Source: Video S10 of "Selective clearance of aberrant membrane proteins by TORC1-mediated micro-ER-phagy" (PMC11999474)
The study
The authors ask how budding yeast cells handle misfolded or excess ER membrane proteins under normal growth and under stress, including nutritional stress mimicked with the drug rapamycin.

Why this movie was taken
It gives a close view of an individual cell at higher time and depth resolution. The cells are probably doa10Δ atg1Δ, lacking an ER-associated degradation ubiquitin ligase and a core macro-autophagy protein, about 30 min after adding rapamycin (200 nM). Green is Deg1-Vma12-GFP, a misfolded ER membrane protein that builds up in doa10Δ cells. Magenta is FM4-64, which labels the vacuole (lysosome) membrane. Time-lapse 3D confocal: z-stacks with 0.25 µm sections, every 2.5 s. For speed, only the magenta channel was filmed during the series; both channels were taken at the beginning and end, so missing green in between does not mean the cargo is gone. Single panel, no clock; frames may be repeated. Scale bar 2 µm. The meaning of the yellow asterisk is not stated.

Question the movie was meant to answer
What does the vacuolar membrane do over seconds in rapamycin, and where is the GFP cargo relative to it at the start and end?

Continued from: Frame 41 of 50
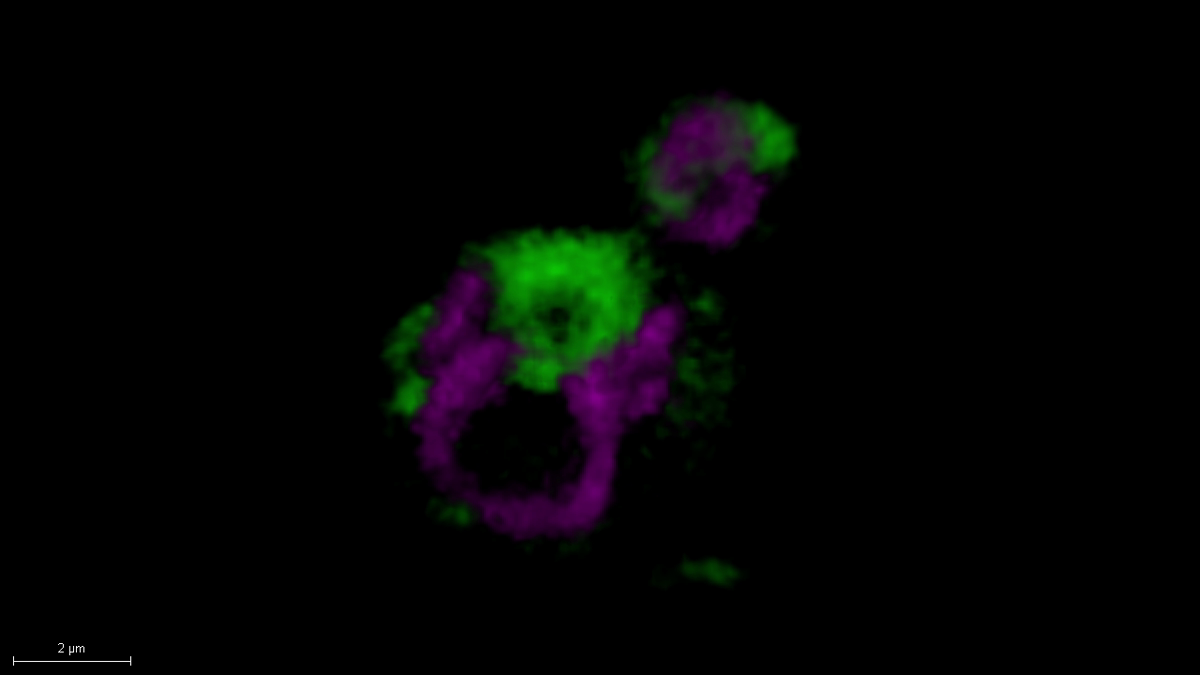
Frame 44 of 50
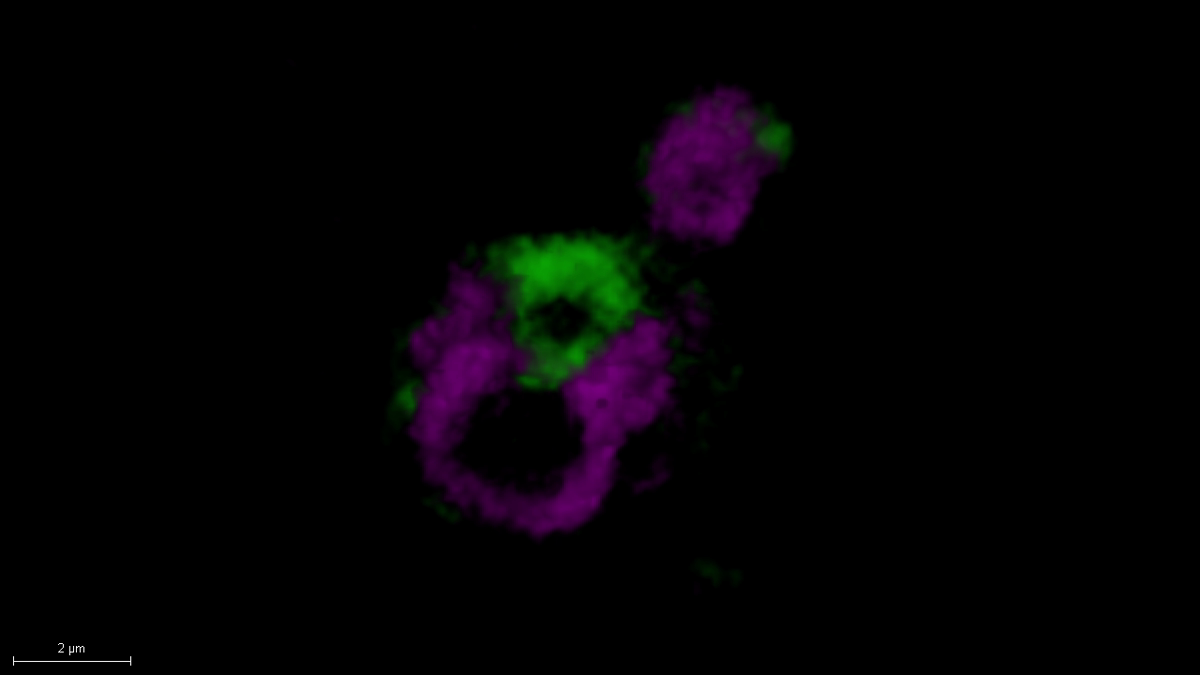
The vacuole keeps its grip on the cargo-rich ER, and the two organelles stay in contact without uptake. The FM4-64 lobe opposite the ER extension's base changes from separate prongs into a solid wedge along the ring, while the lobe on the other flank also broadens. Folded membrane lying partly face-on would look like this, and genuine lobe movement is possible but not required.

Between the lobes, Deg1-Vma12-GFP goes from a blunt knob to a thinner, dimmer wall with a small sliver at the lumen's edge, still joined to the ring. The faint lumenal specks are gone, which supports reading them as background.

Cargo signal also falls in the cortical ER and beside the second vacuole, too quickly and widely for degradation. The ring's opening widens as GFP dims, much as it shrank when GFP brightened at frame 4, so its apparent size probably depends partly on signal strength. The second vacuole fills in again, consistent with a small depth shift.

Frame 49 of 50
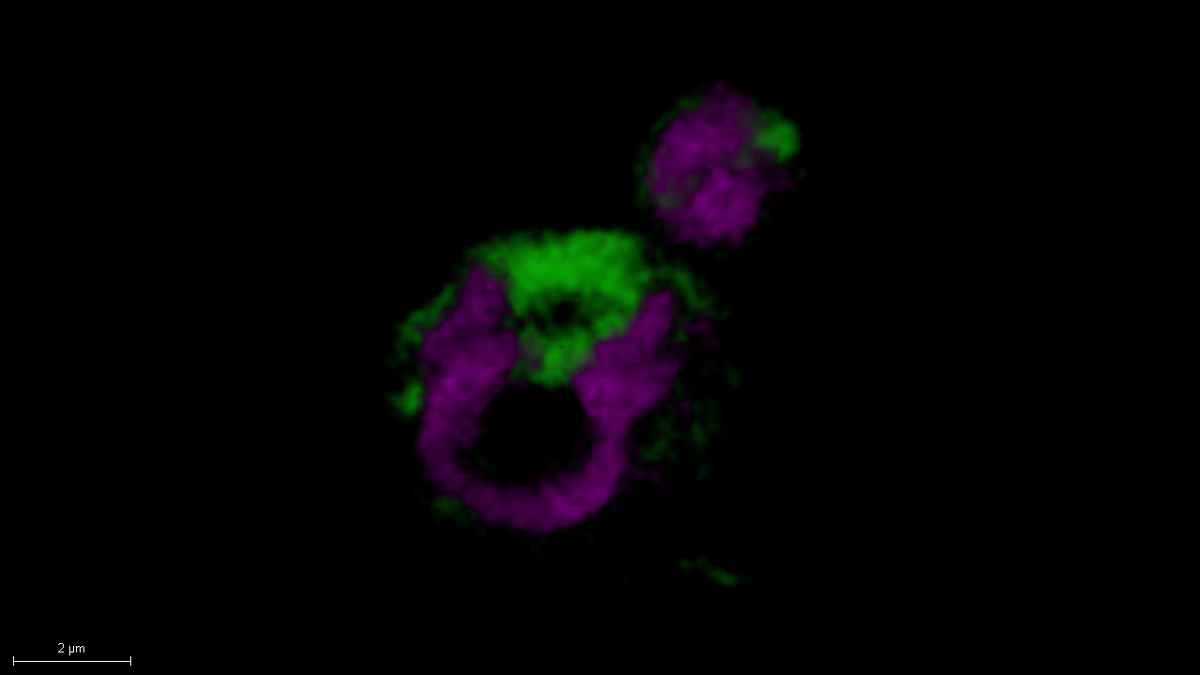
The vacuole still cups the cargo-rich ER with its two lobes, and none of the misfolded protein has visibly been taken in. Deg1-Vma12-GFP between the lobes first narrows to a thin, pointed wall, then thickens into a blunt knob that ends flush with the lumen and stays broadly joined to the ring on one side.

The vacuole's outline has changed since the start. Its lumen has gone from a flat oval about 3.4 µm wide to a rounder space about 2.1 µm across, and FM4-64 now tapers into prongs reaching up both flanks of the ring. Membrane drawn into the lobes around the cargo would look like this, but a section nearer the vacuole's cap could look similar. The lumen has no distinct GFP body, unlike another cell in this study whose lumen fills with cargo, so a lasting ER–vacuole contact or an early, stalled pocket fits better than completed microautophagy.

Strands of cargo now reach from both shoulders of the ring toward the cortical ER. Yeast perinuclear and cortical ER are known to be continuous, so this strengthens the perinuclear reading. Cargo signal also recovers cell-wide and the second vacuole turns patchy, so depth or signal changes could explain some of this.

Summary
When TORC1 is inhibited, yeast vacuoles can take up ER by folding their own membrane around it (microautophagy). This cell, probably unable to use Doa10 degradation or Atg1-dependent autophagy, keeps Deg1-Vma12-GFP in a thick, probably perinuclear, ER mass cupped by two vacuolar lobes. At about 30 min in rapamycin, frame 1 shows cargo between the lobes. By frame 9 the ER reads as a ring, and its projection then alternates between knob, arm and thin wall without advancing. At frames 14-19 a half-micrometre knob is set off from the ring by FM4-64, then rejoins it. The lumen rounds and narrows from about 3.4 to 2.1 µm wide while the lobes become prongs along the ring (41-49). Cortical ER and the second vacuole's cargo patch persist.

The 50 frames hold 20 different images. The first three match a clocked companion view of this cell at 0, 5 and 10 s, so if the spacing holds the movie covers about 95 s. Both markers were recorded throughout, as in a published two-marker version of this method (PMC12365329), not in the FM4-64-only series described.

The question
Partly answered. Between 5 s volumes the vacuolar lobes change outline reversibly, and over the movie the lumen narrows. Small depth shifts could contribute, because the second vacuole varies too, and cargo and FM4-64 signals often change in opposite directions across the field.

The cargo's position is clearer. At the start (frame 1) and near the end (frame 49), Deg1-Vma12-GFP lies beside the vacuole and in the cleft, flush with the lumen's edge. I saw no convincing cargo body in the lumen, whereas another cell in this study fills its lumen with GFP while outside cargo declines. A stable contact or early, stalled pocket fits. A small uptake event hidden behind the cargo is not excluded. The asterisk is present only for the first three volumes, beside the cargo's outer shoulder, where the companion view shows a faint FM4-64 arch; it may mark a suspected engulfment site.

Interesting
1. The vacuole cups probable perinuclear ER, suggesting a nucleus–vacuole junction. Contact is convincing; its identity is uncertain. Microautophagy of the nucleus needs the core autophagy machinery, but uptake of ER whorls does not (PMC4163648), so without Atg1 a junction might hold cargo without completing uptake. Add a nuclear marker and tagged Nvj1, then compare cargo in nvj1Δ cells.

2. FM4-64 is rarely seen over the projection's tip, but the companion view without GFP shows it crossing the cleft at 0 and 5 s. Strong cargo signal therefore hides membrane here at least part of the time. Whether the faint arch over the cargo is vacuolar membrane closing a pocket is uncertain. Electron tomography of the same cell could decide; Vph1 alone would mislead, as the V-ATPase is excluded from nucleus–vacuole junctions (PMC7290522).

3. The second vacuole also has an adjoining cargo patch, often crescent-like. Cargo-rich ER may preferentially pair with vacuoles, or crowding may bring them together. One example gives low confidence. Measure contact in many cells with and without rapamycin, comparing cargo with a general ER marker.

